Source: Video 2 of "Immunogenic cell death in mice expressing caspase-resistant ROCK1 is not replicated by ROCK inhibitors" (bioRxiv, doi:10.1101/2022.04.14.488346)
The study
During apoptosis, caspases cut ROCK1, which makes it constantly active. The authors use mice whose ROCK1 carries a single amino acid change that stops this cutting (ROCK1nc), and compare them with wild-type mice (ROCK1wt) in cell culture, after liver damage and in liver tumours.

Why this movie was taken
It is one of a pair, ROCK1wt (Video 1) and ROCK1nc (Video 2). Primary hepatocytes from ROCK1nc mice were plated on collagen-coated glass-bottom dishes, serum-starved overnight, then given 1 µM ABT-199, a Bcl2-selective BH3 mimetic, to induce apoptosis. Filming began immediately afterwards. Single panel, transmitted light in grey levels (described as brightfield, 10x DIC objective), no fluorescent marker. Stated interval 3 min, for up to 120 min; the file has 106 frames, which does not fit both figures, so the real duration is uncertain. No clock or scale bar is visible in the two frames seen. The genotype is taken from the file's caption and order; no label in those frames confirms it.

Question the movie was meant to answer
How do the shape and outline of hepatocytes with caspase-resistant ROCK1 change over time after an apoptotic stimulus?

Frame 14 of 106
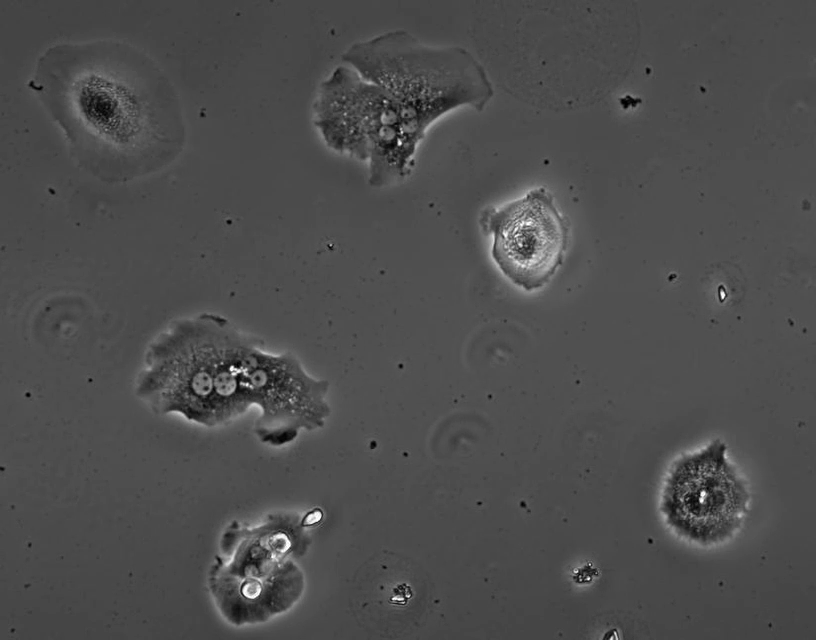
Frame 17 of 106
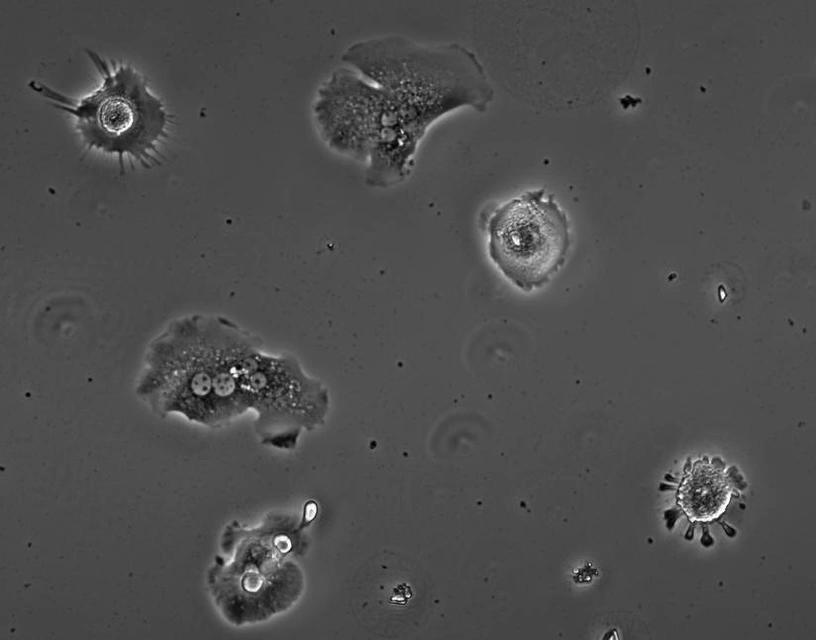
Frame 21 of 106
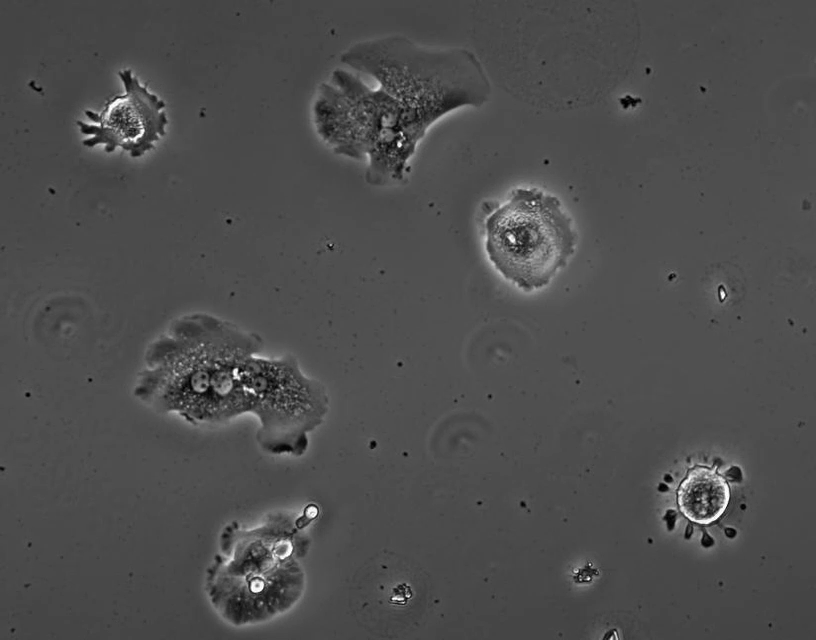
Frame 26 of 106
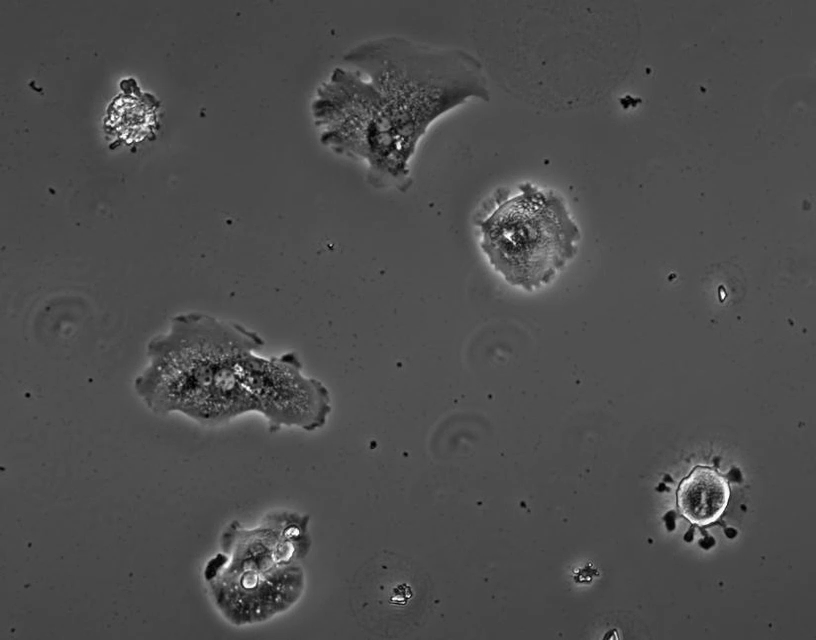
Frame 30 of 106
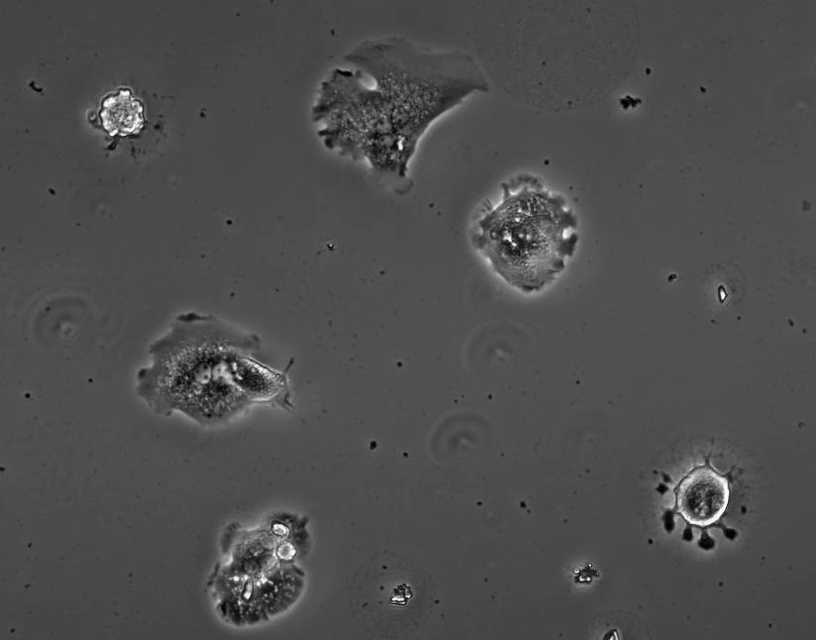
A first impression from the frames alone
Collapsing cell strands a ring of adherent paddles that outlive contact with the body and compact into round pieces. Seen: the margin divides into flat paddles on narrow necks (frames 16-22). Most necks thin or break, the body recedes, and the paddles stay in place to frame 106, becoming smaller and rounder. Established: contracting cells can leave retraction fibres and membrane fragments on matrix, and from memory recent work describes adherent apoptotic 'footprints' that mature into vesicles and depend on ROCK1. Inference: this may be a matrix-anchored route to large extracellular vesicles, distinct from bleb-derived apoptotic bodies. If the genotype is right, it does not need ROCK1 cleavage. Later rounding would suggest sealed fragments relaxing or contracting without a nucleus.

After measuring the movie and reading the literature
Dying liver cell leaves rounding fragments behind
As one dying mouse liver cell pulls inward, it leaves a ring of cell pieces stuck to the collagen, most of which lose their stalks and round up, much as already described in other cell types.

What limits this finding comes first. The tests that would settle it (membrane dye, photobleaching, nuclear stain, inhibitors) cannot be run on transmitted-light files, and the full ring occurs at 1 of 6 cell sites in the ROCK1nc movie and 0 of 9 in the wild-type movie.

In that one cell the observation holds. The spread hepatocyte collapses between frames 10 and 16 and its rim splits into flat paddles on necks. Necks disappear singly up to frames 42-43. Seven of eight tracked paddles last to the end; six of seven become rounder, four clearly, one the opposite way. 'Smaller' needs narrowing: all seven shrink after frames 28-34, but two end larger than at frames 20-24. One large paddle fades at frames 26-29. Debris is stable and drift is about a pixel or less.

The best reading is a retraction footprint, with adherent rim cut off and rounding. Neck loss and rounding are seen. Sealing, absence of a nucleus and the force behind rounding are untested.

Remnants also occur without the ring. Lasting sizeable pieces are left at 3 of 6 ROCK1nc sites and 2 of 9 wild-type sites. That leans the way the authors describe, but one movie each, with clusters and different cell shapes, cannot compare genotypes. In wild-type only 1 of 5 tracked pieces clearly rounds (219 to 109 px, solidity 0.78 to 0.96). If the caption is right, cleavage was not needed in this cell; nothing wider follows.

The source paper already shows the static result in Figure 1: paddles in 1A and membrane patches in 1B, beside the words 'residual contraction fibres'. The time course was published in 2025 as the 'footprint of death', including ROCK1nc MEFs with more branches but fewer rounded vesicles. What remains is a new cell type and a single mutant cell whose pieces round: a new case of a known kind.

The least expected detail is elsewhere. An isolated wild-type remnant loses over half its darkness between frames 102 and 105, keeping its outline, while two neighbours stay unchanged. A flanking piece in another cell fades within one frame. Two further fadings are near or joined to a body and could be drainage. Rupture is plausible in these two, and rupture of apoptotic bodies is known; a cytosolic marker with an impermeant dye would decide.

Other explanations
1. Matrix or dried residue: about 3%. Pieces arise from the cell rim, darken and change shape while debris does not.
2. Tethers too thin to see at 10x: about 15% for most pieces, even for SW. Against: shape jumps as the visible neck goes.
3. Fading phase halo mimicking compaction: explains part of the darkness changes and perhaps W1, the piece with the largest area loss; not SE going from notched and stalked to a disc.
4. Osmotic swelling: fits the growth of S1 and S2 and cannot be separated from inflow through the neck.
5. Bleb-derived apoptotic bodies: against for the ring, which begins as flat rim. The bottom and top-middle remnants do bleb, so the two routes are not cleanly distinct in every cell.

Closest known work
PMC12528690 (opened; 2025 'footprint of death'): nearest. Same flat-to-round adherent remnants after BH3 mimetics in A431, HUVEC, MEF and HeLa. ROCK1nc MEFs leave more and larger branches that round into significantly fewer vesicles; authors call cleaved ROCK1 required for footprint formation and abundant vesicles. Left as new: primary hepatocytes (not found in the passages read) and one ROCK1nc cell whose pieces do round.
PMC12401683 (opened): apoptotic bodies from macrophages rupture, regulated by NINJ1; not substrate-bound footprints. Nearest for loss of contrast.
PMC9740421 (opened): published version of the source, same wording.
PMC8087448 (opened): ROCK1nc MEFs collapse without forceful contraction; no remnant time course in passages read.
PMC4490561, PMC5674152 (abstracts only): beaded protrusions; migrasomes of live cells.

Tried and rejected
Automatic genotype count of new dark objects (28 v 38): rejected, it counted cell interiors and attached sheets.
Summed darkness as mass: rejected; local deficit falls with the halo (SW 13401 to 8691, SE 9272 to 5665).
Body radius 35.5 px (frame 18), 32.8 (frames 38 and 106): may include halo, no claim built on it.
Tracks against rounding in wild-type: four of five change little (R1 0.49 to 0.49; mid 0.91 to 0.90; L299 0.93 to 0.92; L273 0.84 to 0.76).
Loss-of-contrast screen: W1 also falls to 0.54 within 3 frames (25-28), next to the body, so not counted. The 'topright', second debris (main) and wild-type debris boxes were unusable (body or nothing inside, or unstable), so wild-type lacks a debris control; the intact neighbours serve instead.
Sizes in micrometres and rates not given: no scale bar, and 106 frames at 3 min does not fit 120 min.

